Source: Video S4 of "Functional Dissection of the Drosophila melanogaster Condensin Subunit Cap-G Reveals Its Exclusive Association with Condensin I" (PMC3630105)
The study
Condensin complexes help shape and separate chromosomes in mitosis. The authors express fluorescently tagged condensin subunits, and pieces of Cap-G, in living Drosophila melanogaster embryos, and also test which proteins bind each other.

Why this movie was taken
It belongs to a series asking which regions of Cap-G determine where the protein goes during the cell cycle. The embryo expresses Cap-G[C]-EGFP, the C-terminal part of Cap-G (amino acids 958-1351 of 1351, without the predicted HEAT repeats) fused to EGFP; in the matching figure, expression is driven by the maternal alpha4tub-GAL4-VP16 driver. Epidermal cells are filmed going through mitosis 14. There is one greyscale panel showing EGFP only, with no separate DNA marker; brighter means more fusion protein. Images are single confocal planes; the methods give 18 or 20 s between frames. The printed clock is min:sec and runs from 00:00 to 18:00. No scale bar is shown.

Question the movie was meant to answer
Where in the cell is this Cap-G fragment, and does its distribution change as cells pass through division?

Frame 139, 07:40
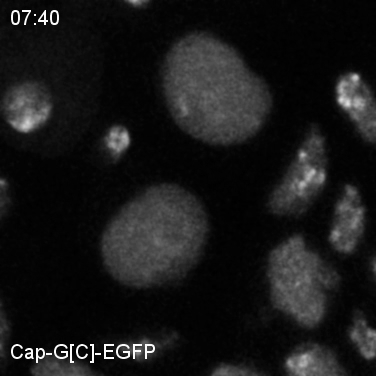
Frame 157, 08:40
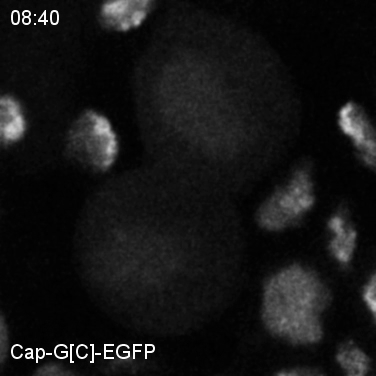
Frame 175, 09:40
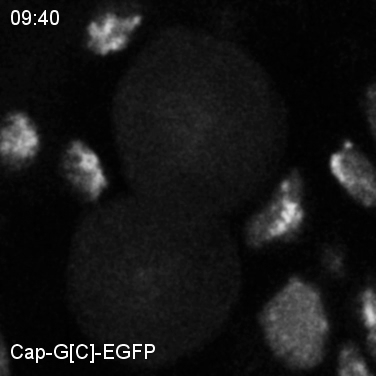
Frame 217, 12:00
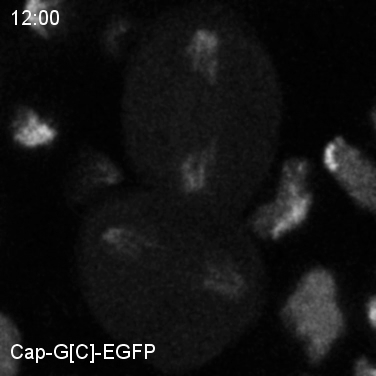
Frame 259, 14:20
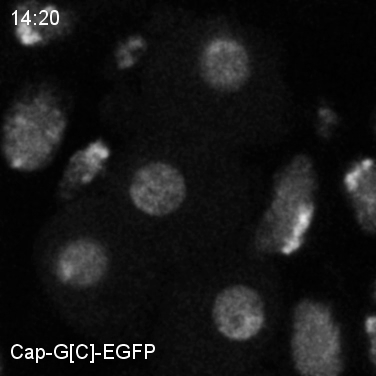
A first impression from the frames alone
The C-terminal fragment switches onto chromosomes at anaphase, when intact condensin I should be near the end of its bound period. Seen: from 10:00 to 11:00 each cell shows at most a faint central bar. By 11:40 each holds two separated faint sets, which brighten sharply by 12:00-12:20 and trail arm-like tails while the surrounding cytoplasm is still labelled. Established: intact condensin I loads early in mitosis and leaves around exit, and Cdk1 activity falls at anaphase. Inference: a Cdk1-inhibited or phosphatase-activated chromatin-binding site may lie in amino acids 958-1351, separate from the HEAT-dependent early loading. The rise follows the metaphase-anaphase transition within tens of seconds and comes before the smooth nuclear outline, so import alone is a poor explanation. Early re-formation of membrane on chromatin could still contribute.

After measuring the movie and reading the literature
Cap-G tail binds chromosomes during anaphase, as published
After spreading through the cell in early mitosis, the tail piece of the fly chromosome protein Cap-G builds up on chromosomes as they move apart, around the time condensin falls off, which the source paper itself reports and discusses.

What this movie cannot decide comes first. There is no DNA marker, no import reporter and no change to Cdk1 or phosphatases, so the cause of the behaviour is untested.

When a fly epidermal cell enters mitosis 14, the C-terminal third of Cap-G leaves the opening nucleus and spreads through the cell. The first reader noticed that it returns to chromosomes in anaphase. The pixels agree, in 2 of 2 fully followed cells and 4 of 4 chromosome sets; two earlier cells agree by eye.

The movie contains 55 distinct images 20 s apart. A weak metaphase bar, about twice the cytoplasmic level, persists to 11:00. By 11:40 the sets are 83-97 px apart but hardly brighter, at 2.2 times cytoplasm on average. They climb to 4.0 at 12:00, 5.3 at 12:20 and 6.4 at 13:00. Three of four sets double within 40 s; the fourth rises 1.8-fold. The switch is therefore steepest 20-40 s after visible separation, not at separation. Tails are visible meanwhile, and smooth outlines come about a minute later.

Intact condensin does the opposite: full-length Cap-G and the HEAT-containing fragment are bright through early anaphase, then leave. In the one S5 cell, the HEAT fragment holds at 4.0-4.2 times cytoplasm just after separation and falls to 1.7 by 60 s. Aligned between two embryos, the C-terminal piece seems to load before the HEAT piece is gone; that is an inference.

Most cytoplasmic loss comes later, as nuclei round up, which suggests chromatin association first and import second. Against this, cytoplasm already falls about 6% in the steep phase, the rise has no clear break, the fragment carries predicted import signals, and the exclusion test in S5 was inconclusive. Early Ran- or membrane-driven accumulation stays possible. Loss of Cdk1 phosphorylation is a fair proposal, with Repo-Man as a tested example of that logic elsewhere.

The decisive point is that the authors already report it. The Results say the fragment binds very weakly in early to mid mitosis and accumulates on segregating chromatids from late anaphase. The Discussion adds that the other subunits dissociate then, and argues that Cap-G can bind chromatin by itself. Fig. 2B appears to show the same embryo. The paper disagrees with itself on 'late metaphase' (Fig. 2A) against 'late anaphase' (text).

So the observation is real but published, and the added mechanism is untested and of a known kind. I score it low.

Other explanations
1. Early NLS-dependent accumulation (importin release by Ran-GTP at chromatin, or membrane and pores on chromatin): about 25% as main cause of the first phase. For: three predicted NLSs, continuous rise to 14:20, slight early fall in cytoplasm. Against: tails, steep rise 20-40 s after separation, most cytoplasmic loss later. Import proxy in S5: the one daughter tracked throughout goes below its surroundings at +120 s (0.92) and clearly at +200 s (0.72), but the second daughter was still 1.04 at +120 s, residual NM on DNA hides earlier barriers, and the tracked nucleus drifts back to 0.84-0.93 at the end. Inconclusive.
2. The target is uncovered as condensin I leaves or as mitotic histone marks go: about 20%. For: roughly reciprocal timing. Against simple vacancy: the fragment appears to rise before NM has left, but only across different embryos.
3. DNA crowding at the poles or a focus change without changed binding: about 7%. Against: all four sets rise together and summed excess more than doubles in each cell between 11:40 and 12:00. Not excluded for A2, which rises least.
4. Display scaling, bleaching or duplicate frames: under 2%.
Causes 1 and 2 can act together, so figures need not sum to 100%.

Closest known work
Nearest: PMC3630105 (opened): same movie, same observation, same contrast with the other condensin I subunits, same conclusion that Cap-G can bind chromatin alone. Left as new: only the 20 s-resolution curve and the untested Cdk1/phosphatase proposal.
PMC3480639 (opened at keyword passages, Repo-Man): dispersed in early mitosis, relocalised abruptly to chromatin at anaphase onset, dependent on loss of CDK phosphorylation. Same kind of behaviour and the proposed mechanism, in a different protein and in vertebrate cells.
PMC11790958 (opened at keyword passages): the human NCAPG C-terminal tail binds KIF4A, with CDK1 and Aurora sites discussed in its partners; no anaphase chromatin binding in the passages read.
PMC7260282 and PMC7170655 (opened at keyword passages): tagged full-length Cap-G in male meiosis (largely lost by late anaphase I/telophase I) and in neurons (nuclear); no C-terminal fragment in the passages read.
PMC10353892 (opened by keyword): Drosophila PP2A-B55 targets; no text match for Cap-G or condensin in the text, tables not checked.

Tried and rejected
Whole-box intensity mixed in neighbouring nuclei and was replaced by tracked sets. Automatic values for the two early cells were rejected as contaminated. Dating envelope closure by NM exclusion works on interphase nuclei (mostly 0.3-0.7, with some near 1), but residual binding masks the first 100 s or more, and one daughter was lost to tracking. My earlier statement that every set doubles within 40 s was wrong: 3 of 4 do. Per-DNA normalisation was impossible without a histone channel. Eight searches found no follow-up on the fragment.

